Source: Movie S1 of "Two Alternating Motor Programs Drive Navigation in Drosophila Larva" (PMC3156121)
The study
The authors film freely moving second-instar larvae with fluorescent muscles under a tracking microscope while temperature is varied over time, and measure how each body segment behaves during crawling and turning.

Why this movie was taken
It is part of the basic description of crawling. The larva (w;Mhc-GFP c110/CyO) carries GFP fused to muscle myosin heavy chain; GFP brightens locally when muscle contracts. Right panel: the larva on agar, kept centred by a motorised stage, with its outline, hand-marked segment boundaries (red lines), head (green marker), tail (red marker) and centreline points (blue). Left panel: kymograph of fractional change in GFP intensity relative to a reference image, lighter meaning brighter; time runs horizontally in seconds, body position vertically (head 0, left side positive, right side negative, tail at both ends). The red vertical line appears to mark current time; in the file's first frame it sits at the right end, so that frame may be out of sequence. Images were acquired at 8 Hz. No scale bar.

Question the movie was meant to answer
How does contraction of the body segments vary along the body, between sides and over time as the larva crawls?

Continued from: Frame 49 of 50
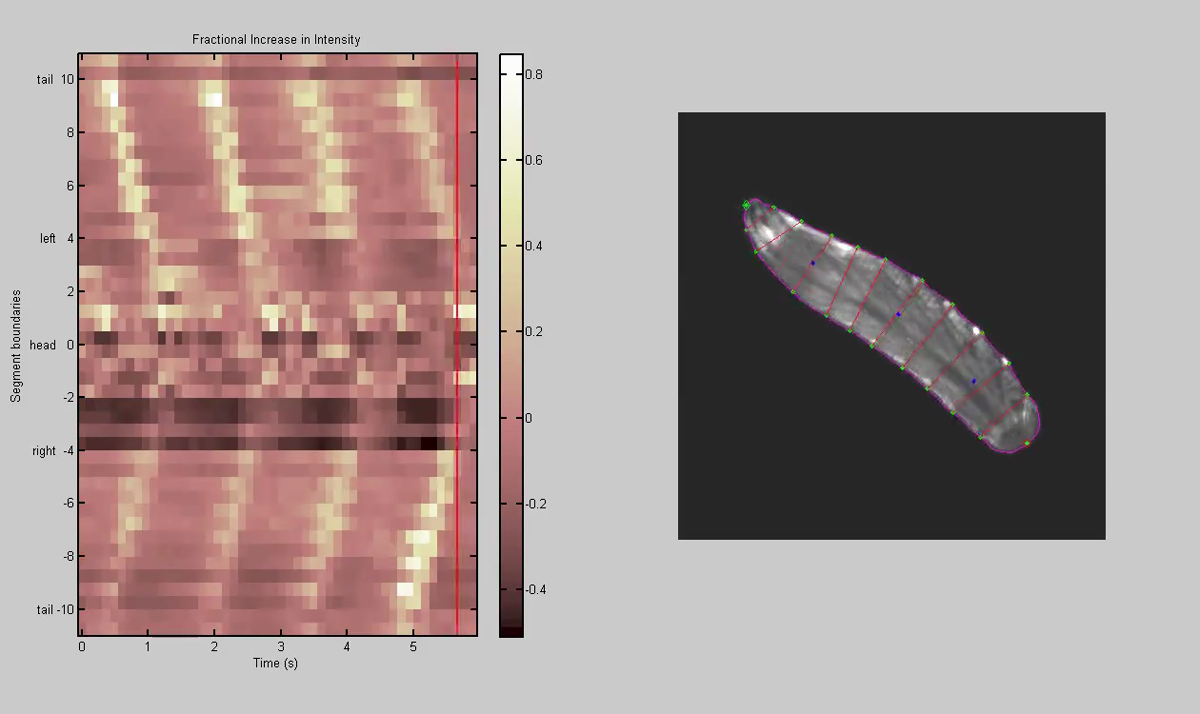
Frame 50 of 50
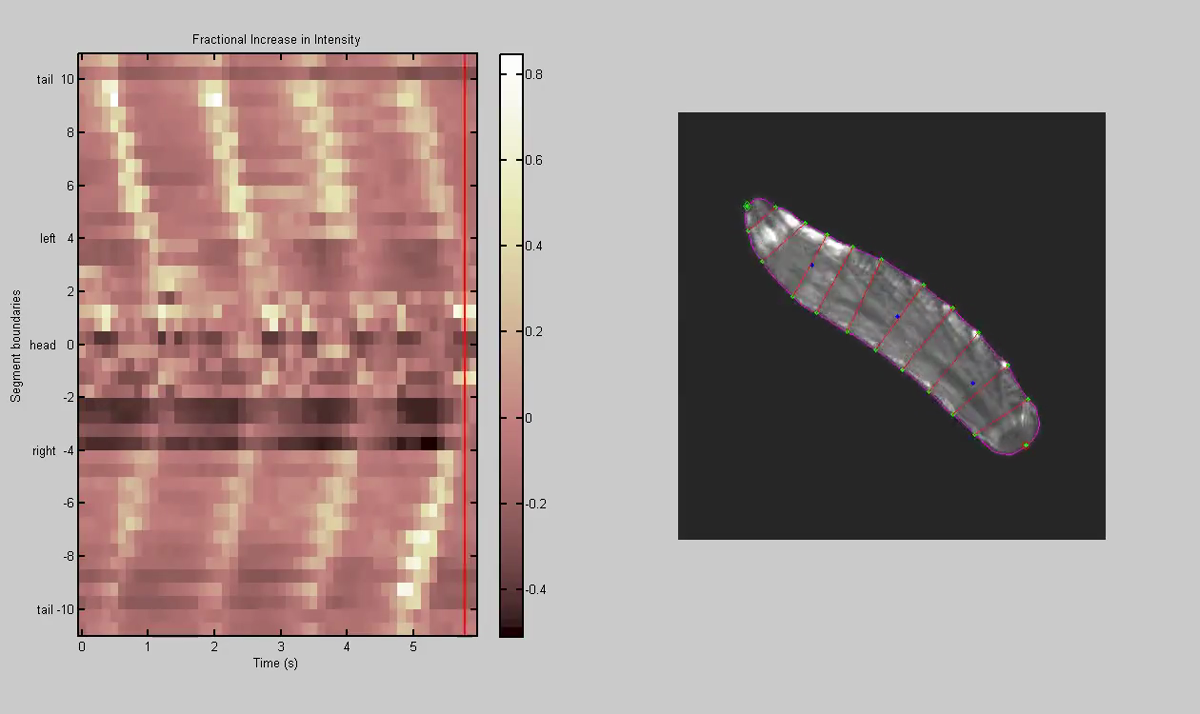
The larva's fourth wave settles into the thorax while the front of the abdomen finishes relaxing. Between about 5.7 and 5.8 s, the third segment shortens by roughly a quarter on the right and less on the left. The fourth shortens mainly on the left, while the two segments behind lengthen on the left, and the rearmost of these also does on the right. Both sides therefore take part, though not equally at this moment. The brightest right-flank muscles, now a continuous strip close behind the head, advance by at most one segment and stay bright, in keeping with the slow thoracic fade after earlier waves.

The foremost segment stays short. Head-to-tail length is unchanged and the tail is still quiet, so no fifth wave has begun. The larva is still rolled, with its midline-like stripe about a third of the way in from the left flank. Over four strides, the motor circuits probably repeat a stable tail-to-head program on both sides, while GFP brightness shifts between them as the body turns.

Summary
The larva crawls by passing waves of muscle contraction from tail to head along a fluid-filled, segmented body. In other larval work, nerve-cord circuits activate the segments in this order. Here Mhc-GFP brightens as muscles contract, and the segment boundaries close up at the same level.

Four waves start at the tail near 0.3, 1.8, 3.1 and 4.7 s. Each crosses the abdomen at about nine to ten segments per second, roughly 0.1 s per segment, with two to four neighbouring segments active together. Third-instar larvae in other work show a similar delay of 0.09 s (PMC9199175). The segments behind dim and re-lengthen, often within about 0.25 s. The body shortens by about 5–7% as each stride begins, stays nearly constant in length mid-wave, and in the first three strides regains length as the wave ends. Contraction then lingers in the thorax while the abdomen rests, until the tail restarts.

Meanwhile the larva slowly rolls. A dark line between the muscle sets, probably the midline, drifts from about two-thirds to about one-third of the way across from the left flank, some 40 degrees if the body is round.

The fourth wave is still in the thorax at 5.8 s. The opening image is the next sample after that, so it is out of sequence. No reversal or large turn occurs.

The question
The movie answers this largely. Along the body and over time, contraction is a repeated tail-to-head wave, about every 1.5 s, shown by frames 6–11, 19–26, 30–37 and 42–50 and by the kymograph. Between sides, the two flanks shorten at similar levels, and their GFP waves coincide on average to within about 0.03 s in every stride. In other work, left and right sides also contract simultaneously (PMC3616270). At 8 Hz, lags below about 0.1 s in any single segment remain uncertain.

Relative strength between sides is not reported reliably. GFP change favours the left about twofold in waves 1 and 2, is nearly balanced in wave 3, and favours the right in wave 4, in step with the roll. Yet left boundaries close at least as much in frame 45. The reference image and hand marking further limit comparison in the right anterior segments and head.

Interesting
First, the head has its own cycle. Its bright internal muscles move toward the tip as each wave crosses mid-abdomen, then draw back as the wave ends, when the foremost segment also shortens before the thorax has fully closed (frames 11, 26, 37, 49). It shortens briefly at stride onset too (frames 6, 19, 30, 42). Head-skeleton thrust and retraction for mouth-hook placement could explain this. I am fairly sure of the repeat, but not of its cause. Faster side-view imaging with mouth-hook tracking, and silencing of head motor neurons, would test it.

Second, the tail restarts as anterior muscles release (frames 17–19 and 42). One mechanical model has the wave's arrival at the head pull the tail forward (PMC9199175), but the body shortens here, which does not fit head and tail moving together alone. Isolated nerve cords still produce forward waves, about ten times more slowly (PMC4637366), so a central timer with sensory feedback that speeds it up is plausible. Confidence is moderate, with only three restarts seen. Silencing proprioceptors while tracking head and tail against the ground would help.

Third, the left-right GFP bias reverses while shortening remains bilateral. The measured roll makes changing exposure of the flank muscles the likely cause, though changing motor drive is not excluded. Volumetric imaging of a calcium sensor alongside a stable muscle marker would separate the two.

